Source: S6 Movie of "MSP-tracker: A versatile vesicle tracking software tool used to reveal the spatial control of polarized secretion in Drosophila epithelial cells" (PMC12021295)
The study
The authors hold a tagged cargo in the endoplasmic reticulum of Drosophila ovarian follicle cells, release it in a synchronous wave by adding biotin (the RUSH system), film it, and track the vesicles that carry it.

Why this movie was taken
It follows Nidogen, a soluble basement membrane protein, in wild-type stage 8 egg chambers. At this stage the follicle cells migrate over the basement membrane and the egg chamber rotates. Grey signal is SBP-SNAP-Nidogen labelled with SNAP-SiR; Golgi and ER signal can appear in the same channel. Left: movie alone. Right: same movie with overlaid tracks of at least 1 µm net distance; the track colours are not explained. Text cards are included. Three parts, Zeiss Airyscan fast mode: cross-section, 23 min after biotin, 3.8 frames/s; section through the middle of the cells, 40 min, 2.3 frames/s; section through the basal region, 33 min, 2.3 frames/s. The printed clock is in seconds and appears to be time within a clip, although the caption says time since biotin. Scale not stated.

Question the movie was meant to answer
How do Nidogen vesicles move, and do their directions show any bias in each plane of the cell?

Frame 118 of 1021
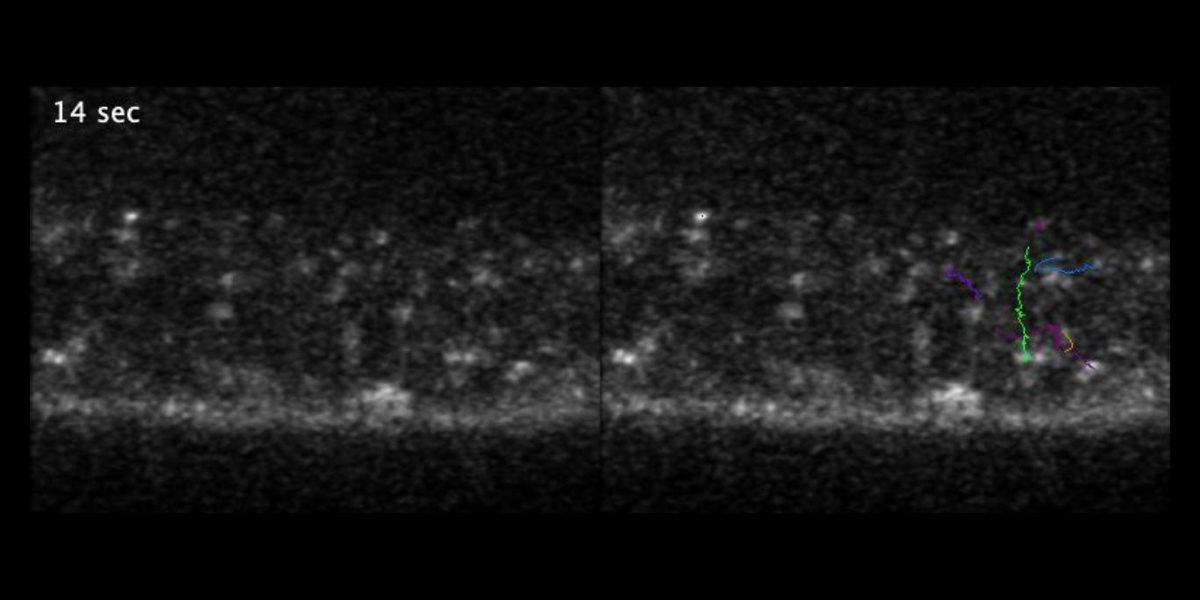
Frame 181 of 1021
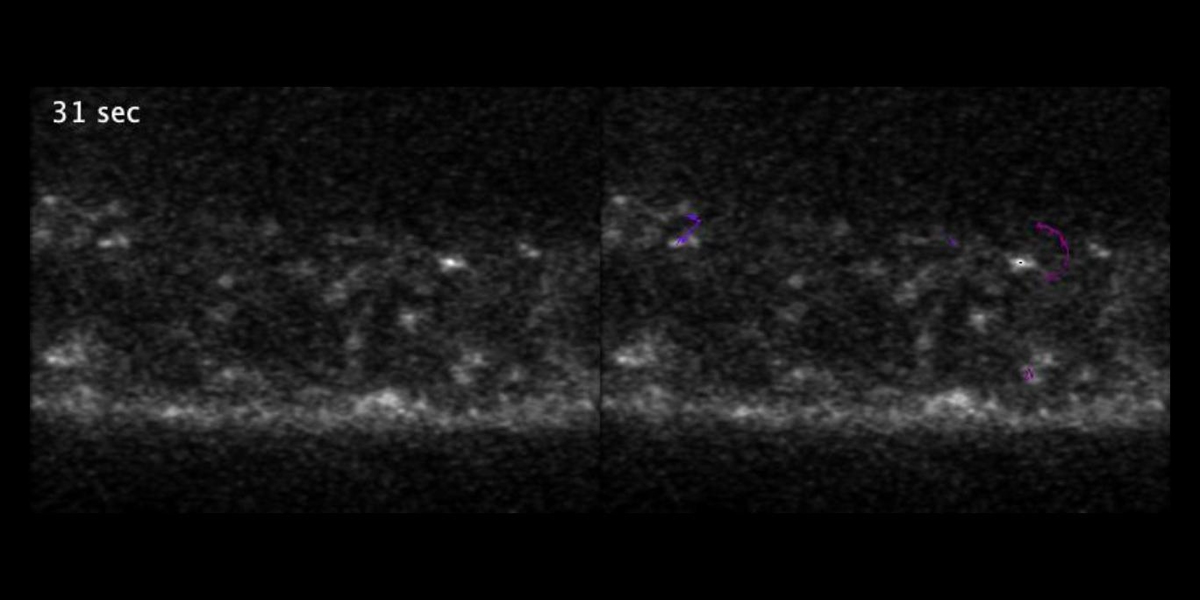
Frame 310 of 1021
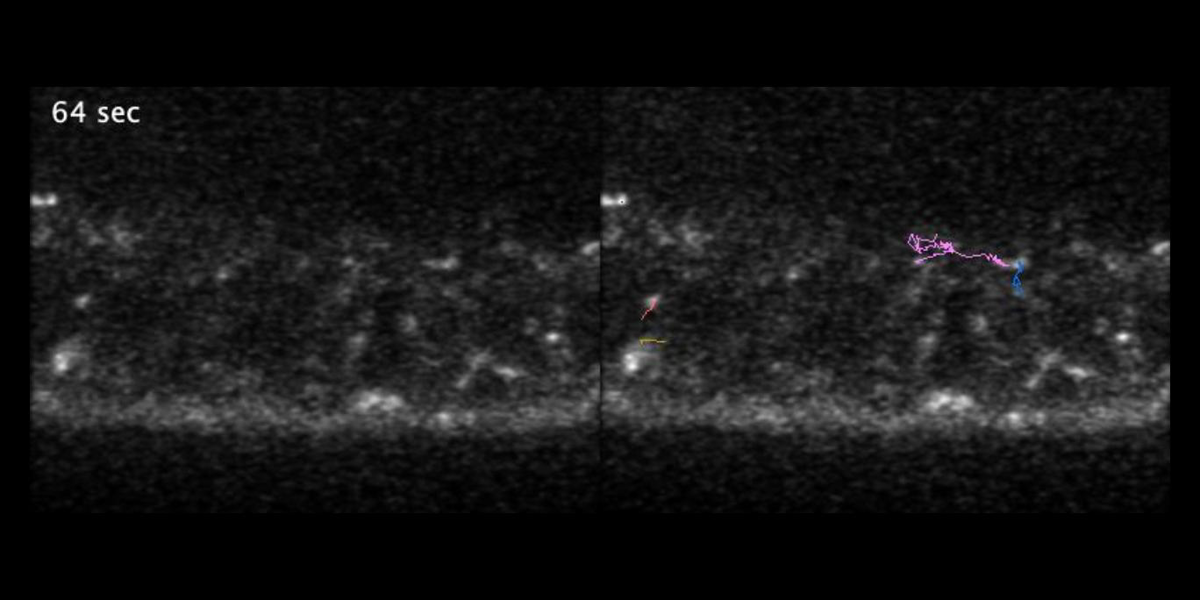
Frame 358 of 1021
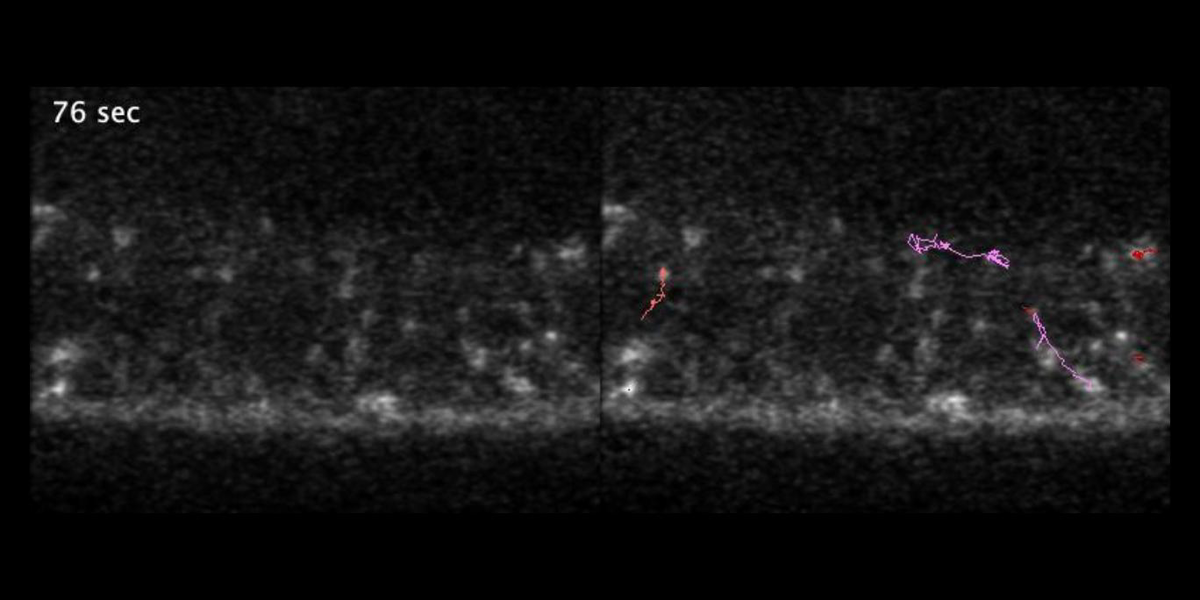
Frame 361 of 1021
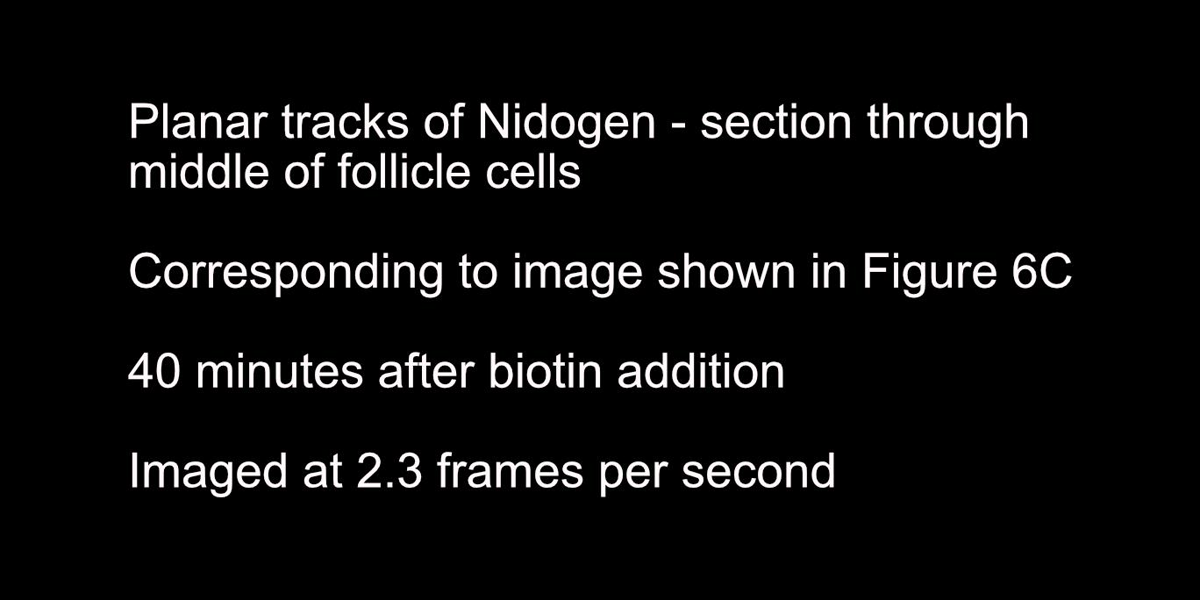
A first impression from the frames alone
One apical-basal corridor is reused for over a minute and starts at an apical hub. The frames show many journeys meeting in one column. A lateral track ends and another track begins at one apical site by 29 s. A bright punctum waits there from about 31 to 46 s. The stop-and-go lateral carrier ends there by about 64 s, just where a basal run is starting. The long basal traveller of about 5-22 s and the bright basal carrier of 74-76 s use nearly the same column. The notes treated these separately and suggested a shared route only for the last few seconds. Inference: a stable microtubule bundle with a loading or sorting site at its apical end (a Golgi unit, or a place where lateral and apical-basal microtubules meet) could channel Nidogen basally, so basal bias could arise from a few corridors. Chance clustering, or one object broken into several tracks, is the main alternative.

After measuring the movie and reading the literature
Nidogen carriers share a two-way lane
In one cross-section of fly egg-chamber cells, about seven runs by carriers of a basement membrane protein went up and down the same narrow lane within 78 seconds, probably because the space beside the nuclei funnels them, and no fixed loading site was found at its top.

What counts against the finding comes first. When track crossings are compared with where spots of any kind lie, the lane exceeds chance in only 3 of 20 tests, and in 8 of 20 when compared with the brighter half of the cytoplasm. The test that would settle the idea, a microtubule or Golgi marker in the same movie, cannot be run here, and no Nidogen movie without microtubules is supplied.

A lane is nonetheless visible. In the raw panel, about seven runs, five basal and two apical, pass through one 1.1 µm column in 78 s. Their paths agree to about 0.23 µm; the same guides moved in time never agreed so well in 150 trials, though I chose the runs by eye. Two carriers can be seen in it at once, so it is not all one object, but some runs may be a single carrier turning round.

The proposed reading needs three changes. Traffic is two-way, so a lane does not by itself create basal bias. The bright carrier of the last seconds leaves the column. The apical site is not a standing hub: it is lit in 51% of frames, while five of five Golgi-like spots are lit in 98-100%, and track starts and ends are no more common there than chance.

Cell shape offers the simpler account. Track groups lie 4-6 µm apart with nearly empty gaps, and the middle section shows vesicles going around dark nuclei. The authors' fixed tubulin stain shows bundles along the cell sides. Carriers that need microtubules and cannot enter nuclei would share these strips. This is inference. The one other Nidogen cross-section, with slow dynein, also has a busiest column used in both directions, but only 3 of 8 tests there are significant.

One event remains open: three spots approach the site and one of about twice the brightness remains. Joining and overlap look the same in a single case.

Fig 6A plots this crowding and Fig 8I a similar one; the text read does not discuss it. Reuse of one track by RUSH carriers is already published in HeLa cells (PMC6605799). What is left is one epithelial example, in both directions, with its cause untested.

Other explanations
1. One chosen stable microtubule bundle within that cytoplasm, about 18%. For: path scatter 0.23 µm against 11.8 px (0.54 µm) in time-shifted controls, 0 of 150 as tight. Against: runs were selected by eye; only 3 of 20 spot-null tests significant; no marker.

2. Fixed Golgi or sorting unit loading the lane, about 3%. For: carriers arrive from both sides at one stop. Against: site occupied in 51% of frames against 98-100% at 5 Golgi-like spots; no excess of starts or ends.

3. One or two bright objects shuttling and broken into tracks, about 5% for the whole lane, more for the shared stop. For: the bright spot of about 23-54 s can be followed with gaps, and some basal and apical runs abut; mid-lane endpoints cluster. Against: two descending lines coexist at 49-56 s, and the first carrier is near the base while another runs apically at 20-23 s.

4. Chance clustering, about 4%. For: 12 of 20 bright-half tests and 5 of 8 Dhc tests are not significant. Against: uniform null p<0.001 at y=215 in 2 of 4 settings and the time-shift control.

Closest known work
Nearest: PMC6605799 (opened). RUSH cargo in HeLa cells; kymographs show 'the same tracks are used several times by distinct transport carriers', with microtubule subsets suggested. Same: RUSH method and reuse of a track seen by kymograph. Differs: cultured cells, transport from the Golgi to focal adhesions. Left as new: the same behaviour, in both directions, for Nidogen in one cross-section of an epithelium.

PMC12021295 (source, opened): plots the crowding, does not describe it.

PMC10939200 (opened): Rab10 and Rab8 routes and exit sites of basement membrane proteins in follicle cells; not lanes in live tracks.

PMC4958304 (abstract only): Patronin and Shot polarise apical-basal microtubules.

PMC2749942 (abstract only): kinesin-1 prefers stable microtubules.

Zajac and Horne-Badovinac 2022 was not found in the search and not read.

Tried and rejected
First tracker settings found too few spots, replaced in a check. Standing hub: rejected by occupancy and by endpoints; the same endpoint scan did find a mid-lane cluster. Drift: under 2 px. Basal-only channel: rejected by 2 apical runs. Slow-basal, fast-apical difference: too few runs, and the paper reports equal speeds, so not claimed. Cytoplasm-limited nulls and the time-shift control were added in a check and lowered my confidence in a chosen bundle. Could not be run: a microtubule or Golgi marker in the same movie; colcemid with Nidogen tracks. Only every second frame was decoded, so fast runs may be under-linked.

